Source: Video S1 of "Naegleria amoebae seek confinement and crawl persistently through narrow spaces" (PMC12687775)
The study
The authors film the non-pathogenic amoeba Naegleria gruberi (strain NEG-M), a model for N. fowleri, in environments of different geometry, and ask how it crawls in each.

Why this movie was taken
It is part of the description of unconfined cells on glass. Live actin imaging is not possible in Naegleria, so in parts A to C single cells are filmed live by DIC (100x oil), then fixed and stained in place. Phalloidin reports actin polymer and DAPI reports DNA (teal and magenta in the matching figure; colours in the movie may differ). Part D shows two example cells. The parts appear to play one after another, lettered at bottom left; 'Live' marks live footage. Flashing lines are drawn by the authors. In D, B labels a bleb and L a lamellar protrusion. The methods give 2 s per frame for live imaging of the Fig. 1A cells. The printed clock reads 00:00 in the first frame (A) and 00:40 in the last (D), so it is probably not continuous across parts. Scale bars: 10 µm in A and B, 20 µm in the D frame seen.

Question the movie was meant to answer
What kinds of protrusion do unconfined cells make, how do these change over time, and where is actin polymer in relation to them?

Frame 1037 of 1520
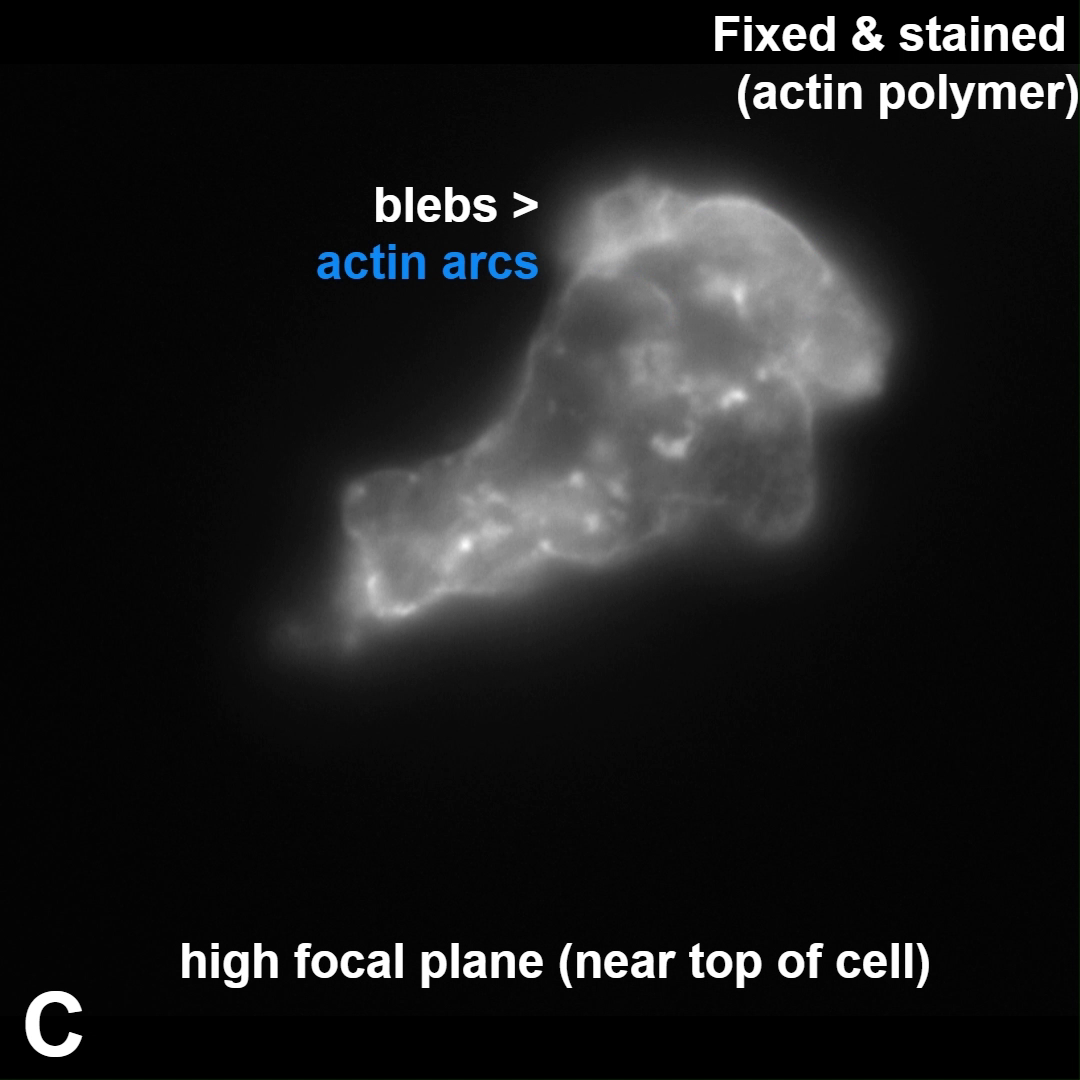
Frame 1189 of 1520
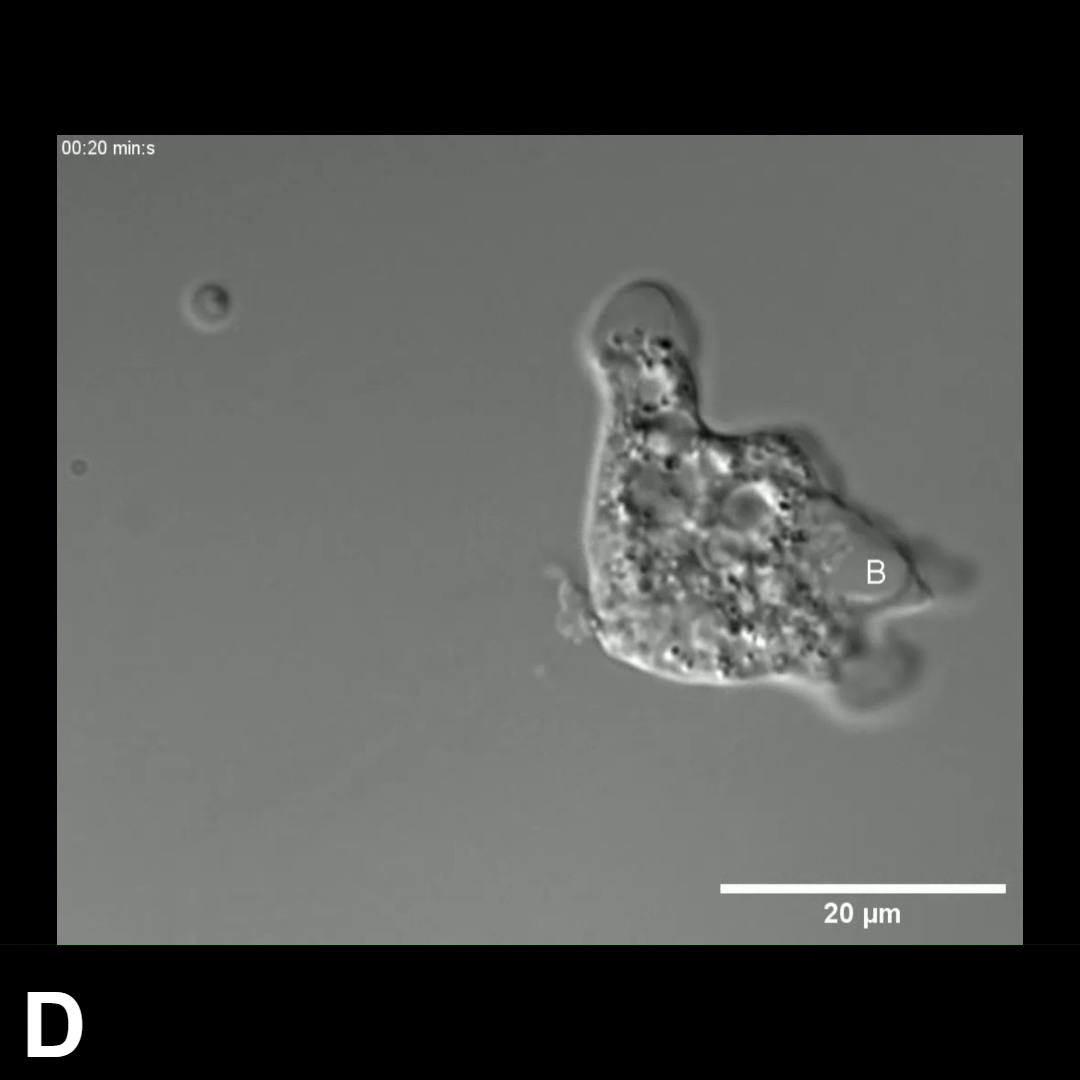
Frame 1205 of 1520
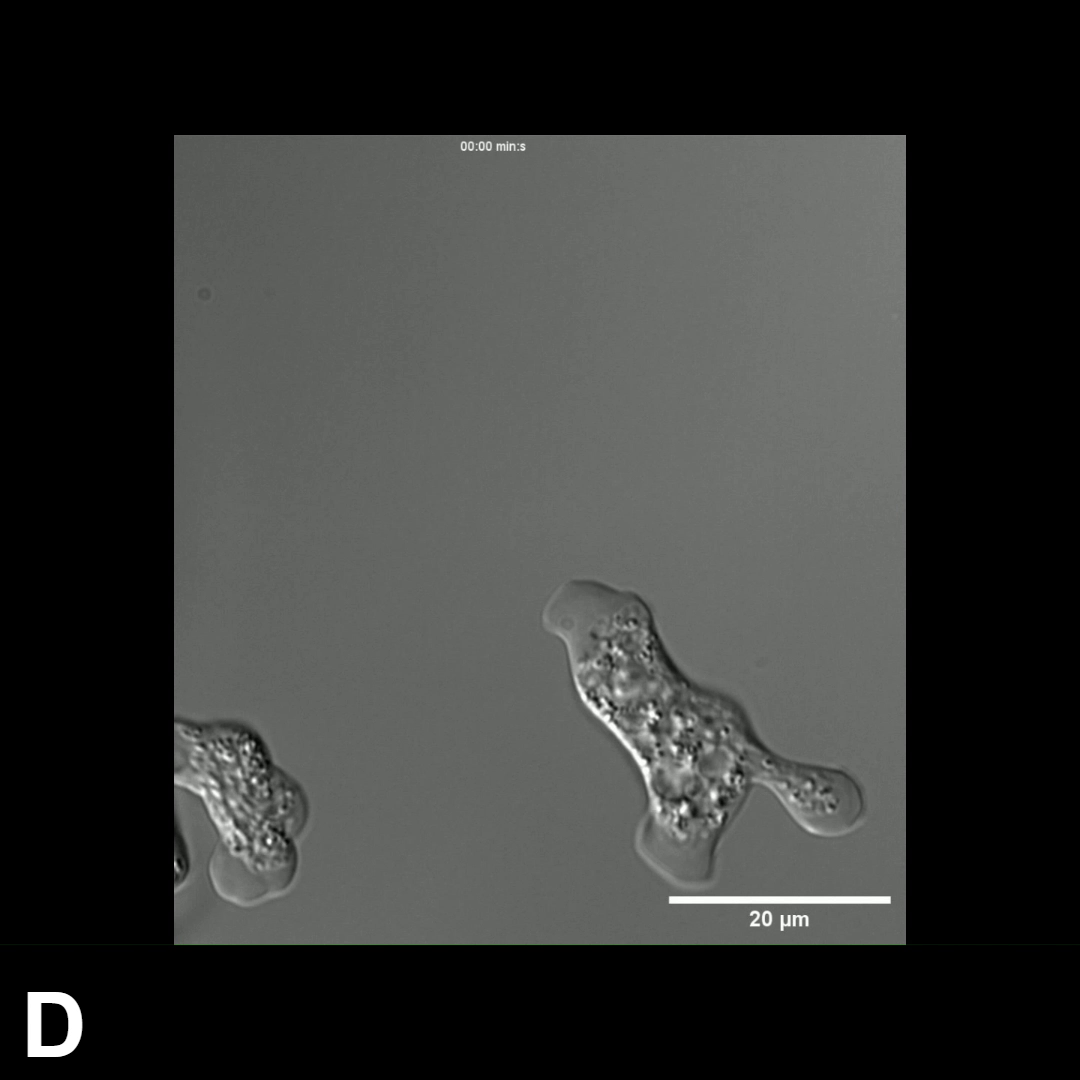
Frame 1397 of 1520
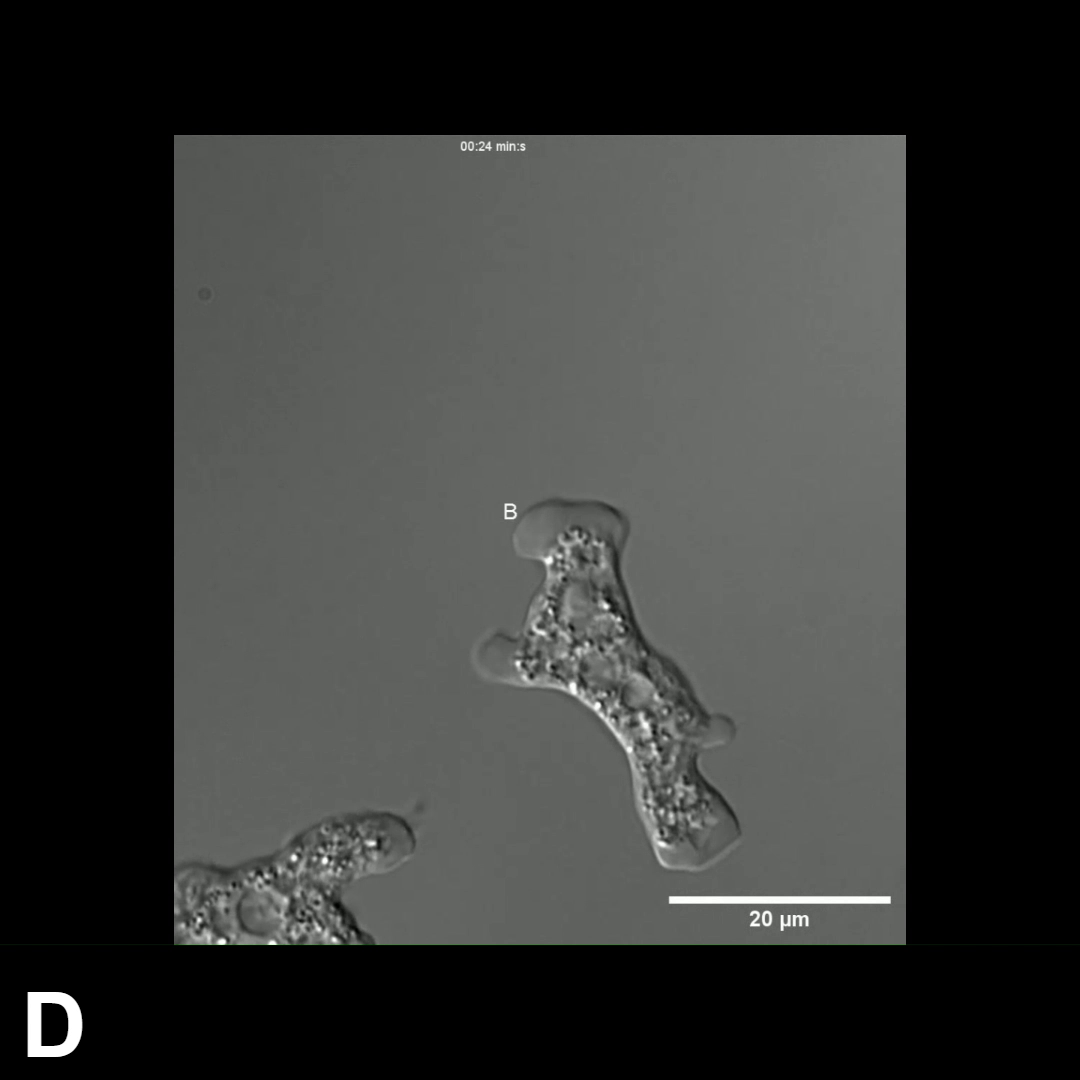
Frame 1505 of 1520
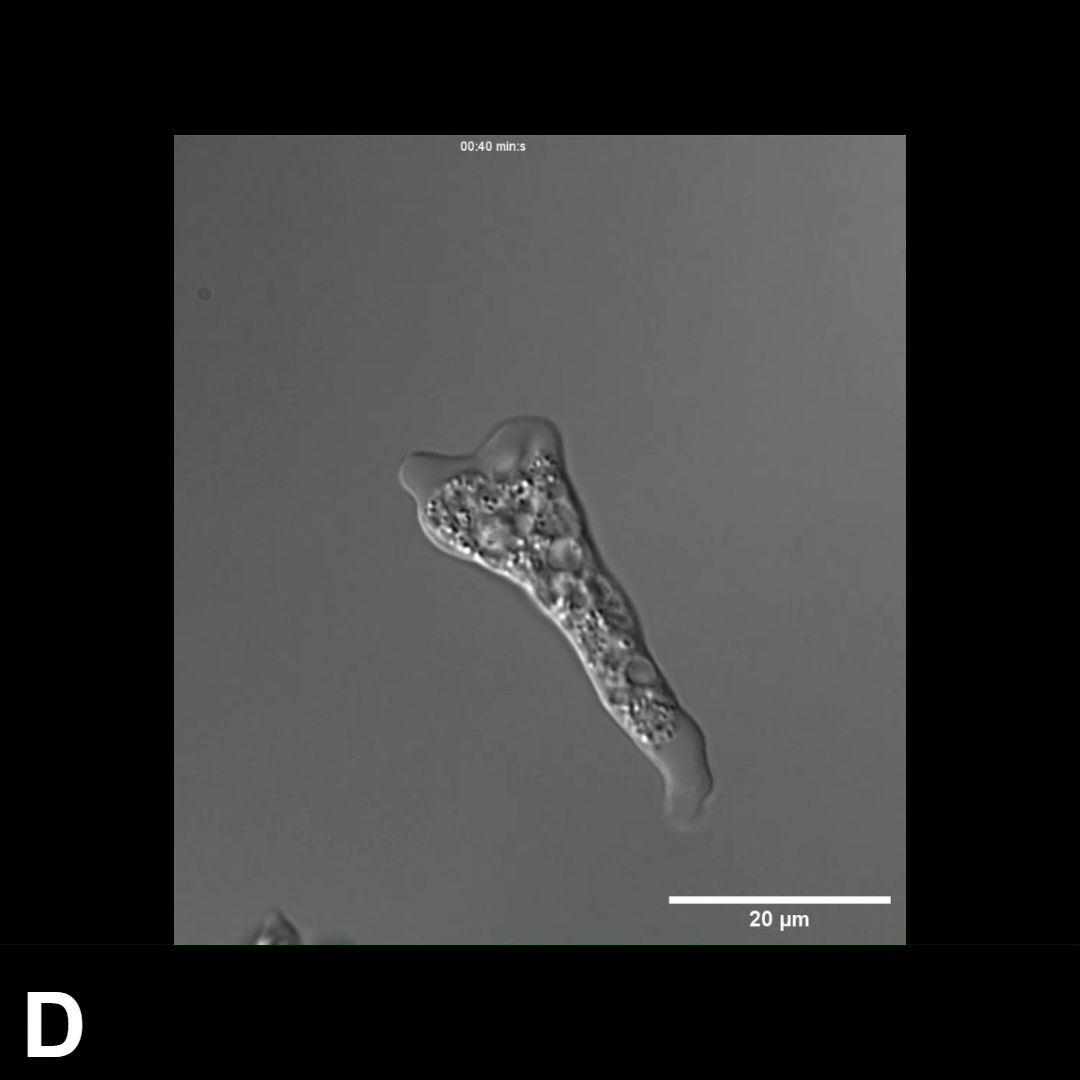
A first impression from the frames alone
Blebs become lamellae at the same site within seconds, twice in one cell. Two rounded lobes, one labelled a bleb (frame 1290, 10 s), are replaced by one angular, pointed sheet (frame 1333, 16 s). Later a labelled bleb swells sideways (frames 1397 to 1419) and the same clear zone is relabelled a lamella (frame 1462). By frame 1505 the sheet has broken into a knob and a dome. The two types therefore look like interconvertible states of one protrusion and not separate programmes. My inference is that membrane detaches first, and actin assembly then fills the clear space and flattens it against the glass. In other cells a bleb usually rebuilds a thin cortex and retracts or fills, so turning into a sheet would be a distinct fate. The authors' labels support the type calls, but part D has no actin stain.

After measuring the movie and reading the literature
Amoeba's rounded front bulges give way to sheets
At the front of one crawling Naegleria cell, rounded bulges gave way twice to what the authors label a sheet, and once a sheet rounded up again; the authors already report such switching, and what drives it was not tested because this cell was never stained for actin.

What was not tested comes first. Part D was never stained, and neither glass contact nor height was recorded, at 2 s per image. The idea that actin fills a detached bleb and flattens it therefore cannot be tested here, and one shape measurement went against a bleb-to-sheet change in the second event.

The finding concerns one front of one cell. In 2 of 2 proposed events the label passes from B to L, with one return from L to B between them. Frame timing is regular and drift is small.

The first event is clear. Two rounded lobes at 10 s are one angular sheet at 12 s, so it takes 2 s or less. The 7.1 µm² cleft between them fills, about nine tenths of the gain is on the cleft side, and the lower tip stays still. The lobes are bridged more than flattened. This comes near to the first reader's own refuting condition, a sheet that starts beside the bleb, though the earlier clear area stays inside the later front.

The second event is weaker. A lobe swells at 26-28 s, joins the neighbouring cap at 30 s, and wrinkles from 32 s. Most of the lobe stays inside the new outline (96%). But at the change of label the outline is rounder, not more angular (circle residual 0.36 to 0.24 µm), solidity shows no jump, and the advance is within the range of the bleb steps. Growth also moves from the lobe toward the cap. The call of 'lamella' here rests on the authors' label and the wrinkled edge.

So the alternation of B-like and L-like forms at one front is likely (0.8); that a single bleb becomes an actin-filled sheet is only possible (0.2). A sheet beside or below the blebs, or further blebbing with an altered edge, fits as well. In part C a front that had passed through rounded caps stained for actin, but the authors describe lamella low and blebs higher there. Carbopol footage gave no test.

The paper already states the result and cites this clip: blebs extended into lamellae and lamellae erupted into blebs. The published caption says these cells switch. Fusion of split fronts into one lamella was described in N. gruberi earlier. What is left is timing and cleft geometry from a single event. Novelty: in the source paper; interest low.

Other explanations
1. The sheet arises beside, between or below the blebs and takes over in projection. For: event 1 gains 87-93% of its area on the cleft side with the left tip still; in event 2 growth shifts from the lobe (66-70% of gain) to an even split with the cap (49%); part C has a lamella in the low plane and bleb arcs in the high plane of the same front (frames 817-1032). Against: 99% and 96% of the earlier clear area lies inside the later front, though projection cannot show that it is the same structure. About 0.4.
2. Both are blebs: further pressure-driven expansion, with corners from adhesion or tension. For: advance and outline of event 2 do not separate L from B. Against: angular edge in event 1 and wrinkles from 32 s. About 0.3, higher for event 2 than event 1. Rivals 1 and 2 and the main reading may each hold for a different event.
3. Focus or viewing angle: granules and edge stay sharp by eye. About 0.05.
4. Splice or drift: regular steps and a near-fixed blemish. Below 0.02.

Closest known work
Nearest is the source itself, PMC12687775 (opened): same cell, same claim. PMC13598255 (PNAS version, opened): same. PMC10646312 (opened): in N. gruberi 'these bifurcating protrusions often fused to restore a large lamellar extension', the same form as event 1, though those protrusions did not appear as blebs. PMC3989058 (review, opened): cells use blebs and lamellipodia together or interchangeably. PMC5010735 (passages opened; abstract): zebrafish cells with blebs and actin-rich protrusions. PMC2994655 and PMC4773234 (searched inside): no same-site conversion passage found with the words used. Zatulovskiy 2014 (cited) and Bergert 2012 (PMC3437886, title) could not be opened. Left as new: only the timing (within 2 s) and the cleft infill, from 1 event.

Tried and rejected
Automatic segmentation lost the faint edge. The traced 12 s outline failed and a first hand outline lay inside the edge; both event 1 results were dropped and redone once in a fixed region. Because that outline was drawn by hand after two failures, the near-complete cleft filling is supported by the images but not blinded. Outline roundness and advance were tried as a test of bleb versus sheet in event 2 and did not support a change. The label search in Video S2 mistook bright cell detail for letters and was not used.

